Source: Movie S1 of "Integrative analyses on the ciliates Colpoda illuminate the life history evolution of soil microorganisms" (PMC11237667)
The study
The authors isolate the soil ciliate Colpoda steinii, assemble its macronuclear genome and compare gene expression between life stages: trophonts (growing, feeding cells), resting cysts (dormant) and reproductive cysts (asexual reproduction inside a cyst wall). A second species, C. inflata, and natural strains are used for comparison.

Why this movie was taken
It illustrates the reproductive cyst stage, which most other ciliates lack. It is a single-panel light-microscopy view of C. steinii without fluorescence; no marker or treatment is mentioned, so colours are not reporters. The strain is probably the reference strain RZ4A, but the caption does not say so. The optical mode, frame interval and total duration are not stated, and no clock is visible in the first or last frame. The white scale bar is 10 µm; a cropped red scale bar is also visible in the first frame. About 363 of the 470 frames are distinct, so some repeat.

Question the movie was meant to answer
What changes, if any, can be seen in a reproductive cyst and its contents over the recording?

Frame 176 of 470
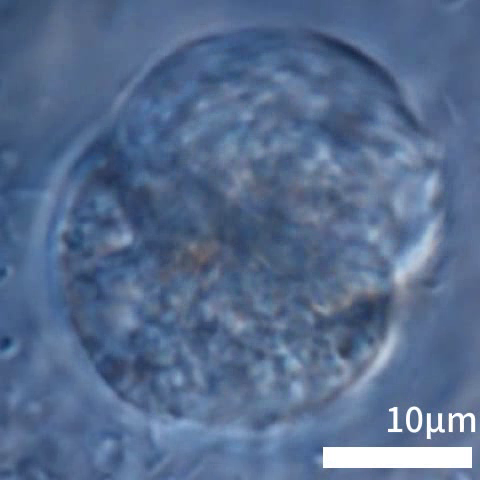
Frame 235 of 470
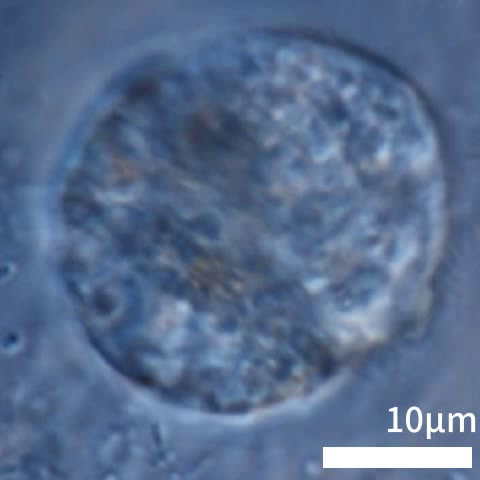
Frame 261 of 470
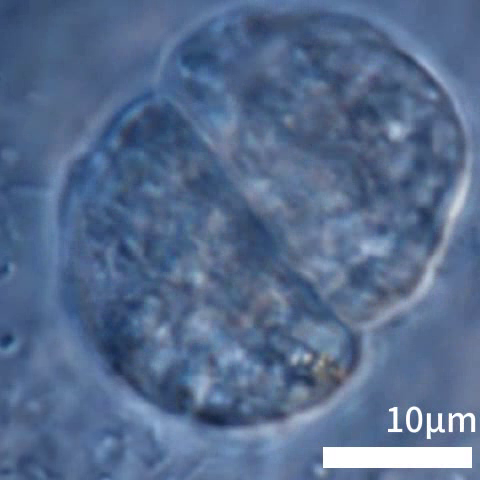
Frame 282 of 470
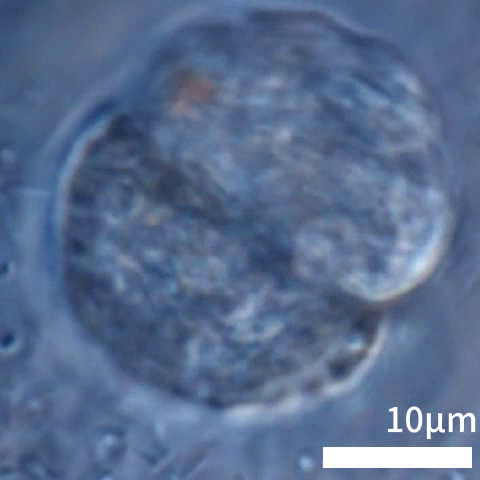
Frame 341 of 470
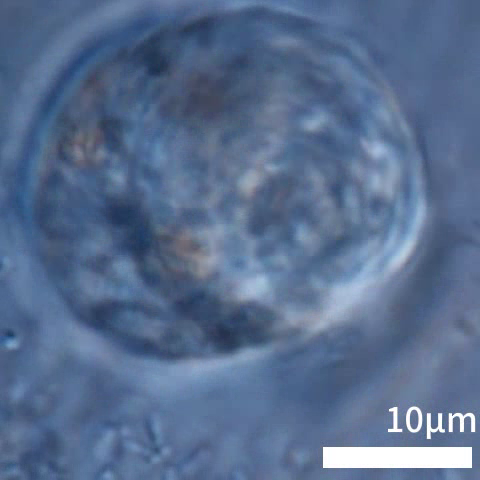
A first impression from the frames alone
One daughter keeps turning clockwise against a nearly stationary sister before release. Seen: the upper daughter's brownish inclusion passes over the top from left to right several times (near frames 138, 195, 246, 309 and 345). Over much of that time the sister's inclusions and the outside particles shift only a few micrometres. Concentric streaks at 201, 321 and 341 centre on the turning body. Known: ciliates swim with a handed spiral and rebuild cilia before leaving a reproductive cyst. Inference: the two cells are mechanically separate and motile before exit, and the constant direction may reflect the handedness of ciliary beating. The sister's relative stillness is unexplained: it could be wedged against the wall or less mature. This goes beyond the background, which mentions only division inside a wall.

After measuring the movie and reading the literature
Cyst sisters turn separately, later in opposite directions
In the one cyst filmed, one newly divided Colpoda cell turns mostly clockwise on screen while its sister at first shows no net turning, but the sister later turns too, mostly the other way, so it is not permanently stuck.

Colpoda divides inside a cyst wall and its daughters must hatch as swimmers. This report concerns one cyst and two cells; no second movie exists. Ciliary drive was not tested, cell orientation was not resolved, and the test for solid-body turning worked cleanly in only one of five segments.

The turning of the upper daughter is real. With repeated frames removed and background motion subtracted, it turned clockwise in 142 of 162 frame pairs over frames 119-362. In frames 119-234 its median was 5.1 degrees per frame while the sister's was -0.07, with an interval spanning zero, and the upper cell rotated more in 76 of 78 pairs. Artificial rotations were recovered in both regions, so slow net turning of the sister would have been seen. The sister still shifts slightly more than the background.

The second half of the claim fails. From frame 235 the sister's texture speed doubles, though background jitter also doubles, and it turns weakly the other way (22 of 63, then 6 of 21, pairs positive). Four of the five claimed inclusion passes hold; the one near frame 246 is a hover. After the cells part, the contrast is plain: the cell left in the cyst turns counter-clockwise in 57 of 63 pairs, the released one clockwise in 53 of 63, though it is partly out of view and falls to 10 of 17 late on.

These facts favour two separate, self-propelled cells. Cilia are the obvious motor but are inferred. The sister's early stillness may be late onset or wedging. Passive dragging could contribute to its later turning, but the rates are not anti-correlated.

The handedness idea is not supported as stated. The sisters turn in opposite senses on screen, as expected if they face opposite ways, so direction in projection says little.

The source paper infers from expression data that progeny make and move cilia inside the wall and plots cilium and motility terms. I found no mention of rotation or of sister differences. The nearest paper I opened, a ciliate review, calls rotation before leaving a cyst typical; Balantioides circles before exit; and pre-exit motility is known in another Colpoda.

What remains new is small: in one cyst, a staggered start and then opposite turning, which chance orientation could produce half the time. Many cysts filmed through depth, with cell poles identified, would test it.

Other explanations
1. Cytoplasmic streaming under a still cortex (about 8%): for, only internal granules are tracked and the solid-body test failed in three of five segments; against, near-margin speed is high in 165-181, streaks reach the margin, and turning continues after release.
2. Passive gearing or drag of the sister through contact (about 20% as a contributor to the sister's late turning): for, opposite senses from frame 235 and after release, with the cells still touching or close; against, rotation rates are not anti-correlated (Spearman +0.21 and +0.20, both p=0.06), and no net sister turn in 119-234 despite contact.
3. Drift, splice or repeated frames as the cause (under 3%): against, background median 1-2.8 px, repeats removed, no obvious splice in the window. The view does shift as a whole in 399-420, but the fit separates translation from rotation.
4. Sister unable to move throughout: unlikely given its later turning, unless that is wholly passive; a temporary delay remains possible.
5. Sister temporarily wedged against the wall: not excluded.
6. Sister turning early about an axis in the image plane, which the fit would miss: its slow texture speed (3.4 px) argues against fast turning, not against slow turning.

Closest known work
Nearest opened: PMC8891572 (passages read), a review stating that escape from the cyst wall is 'typically initiated by the active rotation of the cell within the cyst'. Same: rotation before exit. Differs: mainly resting cysts, no sister pair.
PMC12389738 (passages read): Balantioides coli circles slowly, then faster, in its cyst and deforms the wall before exit. Differs: excystation, no sister comparison.
PMC4070682 (passages read): Colpoda cucullus leaving resting cysts; the membrane is stretched by the ciliate's movement until it bursts. Same genus and pre-exit motility; differs: resting cyst, single cell.
PMC2873486 (passages read): reproductive cysts in Glauconema; no rotation passage found.
PMC8531007 (abstract only): Tetrahymena swims on a right-handed helix.
PMC11237667 (source): as above.
What is left as new: in one cyst, sisters start turning at different times and then show opposite screen senses. Older Colpoda division-cyst papers, which may describe this, were not reachable.

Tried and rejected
Radial speed profile in five segments: clean in one, rough in one, unusable in three. Gear coupling by frame-to-frame correlation: no anti-correlation, weakly positive. Joint rotation before frame 119: poor matching, no net direction, nothing claimed. Automatic brown-spot tracking wandered when the inclusion defocused, so passes were checked by eye. Eight literature searches found no report of opposite turning in sister ciliates; they match titles and abstracts only and do not cover older closed literature.

